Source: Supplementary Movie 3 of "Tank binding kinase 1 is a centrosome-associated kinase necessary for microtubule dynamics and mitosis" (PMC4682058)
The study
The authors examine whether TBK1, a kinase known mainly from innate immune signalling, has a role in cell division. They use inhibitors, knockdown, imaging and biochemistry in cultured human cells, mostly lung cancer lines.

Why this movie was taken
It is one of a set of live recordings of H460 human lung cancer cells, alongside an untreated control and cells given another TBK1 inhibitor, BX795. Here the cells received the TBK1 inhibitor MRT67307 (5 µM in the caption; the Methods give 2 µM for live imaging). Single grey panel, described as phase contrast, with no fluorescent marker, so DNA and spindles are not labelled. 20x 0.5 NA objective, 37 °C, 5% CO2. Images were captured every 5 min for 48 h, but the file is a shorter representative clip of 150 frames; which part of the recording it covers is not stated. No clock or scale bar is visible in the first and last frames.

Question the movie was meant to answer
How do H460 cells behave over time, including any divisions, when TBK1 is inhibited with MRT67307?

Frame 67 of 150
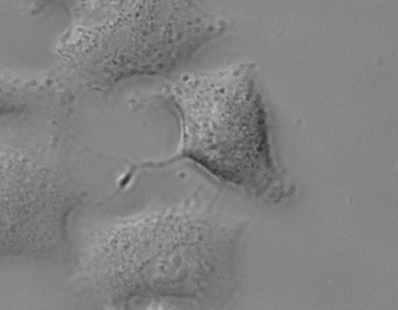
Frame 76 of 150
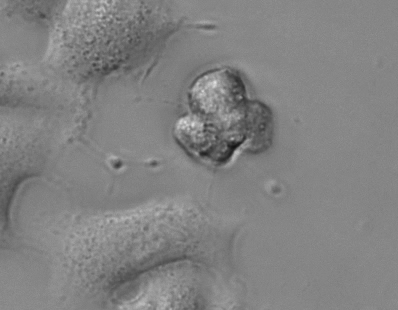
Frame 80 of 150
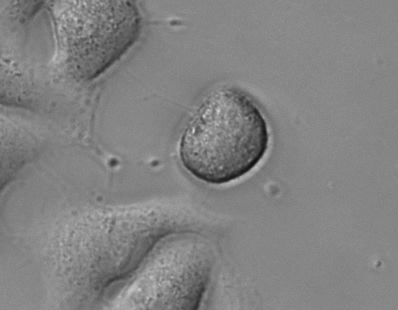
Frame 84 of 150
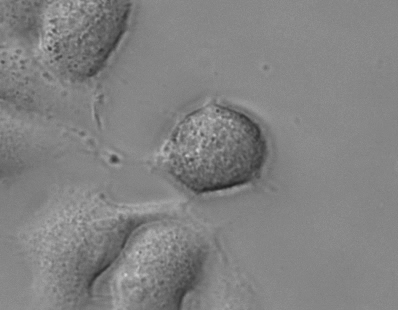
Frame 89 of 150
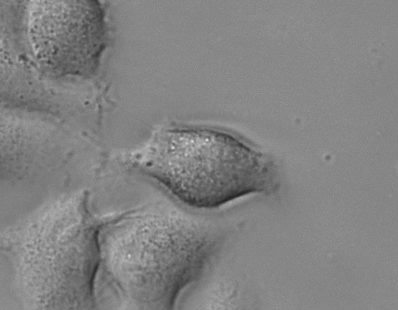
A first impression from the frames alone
One rounded cell forms about four lobes, loses every cleft and respreads undivided. Seen: the cell is a sphere at 73, at least three lobes at 76, four lobes in a rosette at 77, one smooth body at 80, and re-adhering at 84. Established: a normal division makes one furrow and two daughters, and the notes report this for untreated H460. Inference: failed multi-furrow cytokinesis under MRT67307. Spindle, DNA and nuclear number are not visible, and MRT67307 has targets other than TBK1.

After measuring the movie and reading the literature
Drugged cell pinches into four, then becomes one
One lung cancer cell given a TBK1 inhibitor rounded up, pinched into about four lobes, then lost every visible cleft within a few frames and spread out again as a single undivided cell.

No marker for DNA, spindle or centrosomes exists in this movie, so why the cell failed to divide cannot be tested here. What can be seen is clear. One MRT67307-treated cell rounds at frames 71-72, is a smooth sphere at 73-75, has about four lobes at 76 and a four-part rosette at 77, then three lobes at 78, one notch at 79 and a nearly smooth body at 80. It re-adheres at 83-84 and stays one cell to frame 150. No frames are duplicated or spliced. Gradient in a fixed central disc rises from about 5 to 9 and falls to 6-7, not quite to baseline. An automatic outline count was unreliable: 4 peaks at 76, 3 at 77 and 2 on smooth spheres. The lobe count is by eye.

In the other H460 movies, at least 6 of 6 control divisions make one furrow and two daughters. Under BX795, a second TBK1 inhibitor, four cells form four or so lobes. Merging of lobes is clear in two, likely in a third and uncertain in the fourth; a fifth cell divides normally. Full collapse into one is therefore 1 of 5 multi-lobed cells. Treated HeLa cells go the other way: about five exits from mitosis were undivided, none with visible lobes in sampled frames, and some cells stayed rounded for 30 or more frames.

I read the event as a probable multipolar division in which every furrow regressed (about 70%). The paper's fixed images of four pTBK1 spots around cross-shaped DNA, and of a multipolar spindle under MRT67307, in H460 support this. That this cell had four poles or ended multinucleate is inference. The main rival, about 23%, is disordered furrowing around unsegregated DNA, as HeLa exits suggest; Aurora kinases are confirmed off-targets of MRT67307. Death is excluded by recovery. Neither TBK1 nor an off-target is shown to be the cause.

The source says its H460 movies show a stop beyond metaphase, multinucleate cells and reversion from mitosis. The outcome is in the paper; the rosette and its collapse were not in the passages I found. I viewed Figs 2, 3 and 4 and read the supplement's text; Figs 1 and 5-8 and the supplement images stayed unopened when calls ran out. The nearest paper opened, PMC10702366, already reports multipolar cytokinesis and multinucleation in TBK1 knockout HeLa. What is left is one live example of full collapse in H460: a new case of a known kind.

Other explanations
1. Disordered furrowing or cortical hypercontractility at mitotic exit around unsegregated DNA (for example through Aurora-family inhibition): about 23%. For: in HeLa under MRT67307, treated cells leave mitosis with a single unsegregated DNA mass; Aurora is an off-target; short interval from sphere to lobes. Against: few, smooth, similar-sized lobes in a cross; in BX795 H460 the same figure gives bodies that stay separate. H2B imaging would decide; it does not exist for H460 here.
2. Real separation into four followed by fusion: about 3%. Clefts close within 2-3 frames, which favours incomplete furrows.
3. Spontaneous multipolar division unrelated to drug: about 3% as the sole cause. 0 of at least 6 in control, but clips were chosen by the authors, so frequencies cannot be compared.
4. Apoptotic blebbing: about 1%. The cell re-spreads and moves for 66 more frames; a dying BX795 cell looks different.
5. Splice, focus or overlap artefact: under 1%.

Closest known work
Nearest opened: PMC10702366 (NAP1/TBK1, J Cell Biol 2023, passages): TBK1 and NAP1 knockout HeLa show multipolar cytokinesis, unequal cytokinesis and bi- and multinucleated cells; Aurora kinases confirmed as MRT67307 off-targets. Same: multipolar cytokinesis with multinucleation. Differs: genetic loss, HeLa, confocal stills in the passages read. What is left as new: a live sequence of one H460 cell whose rosette collapses completely.
PMC4682058 (source, passages): same cells, drug and undivided outcome; no rosette.
PMC6721694 (heat stress, passages): live mitotic slippage, cytokinesis failure, fusion and multipolar division in cancer cells; different trigger.
Abstract only, not opened: PMC4891019 (chrysotile, cytokinesis regression and multipolar mitosis), PMC3208627 (p53, tetraploid multipolar mitosis), PMC2719800 (multipolar spindle coalescence).

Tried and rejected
Outline segmentation three times and an outline lobe count that gave false peaks. Counting nuclei after respreading: no contrast. Neighbours in the main movie: left-edge cell contracts at 28 and re-spreads by 34-40; upper cell has a notch at 85-86, gone by 87; both cut by the frame edge, not counted. Cell size as a sign of polyploidy: dropped, rounded cells are of similar pixel size by eye and clip scales are unknown. HeLa fluorescent proof: no rosette found. A general claim that inhibited cells exit mitosis promptly: dropped, since some inhibited HeLa cells stay rounded for 30 or more frames, which fits the paper's wording. Literature searches for MRT67307 cytokinesis work and four-furrow regression gave no closer match.

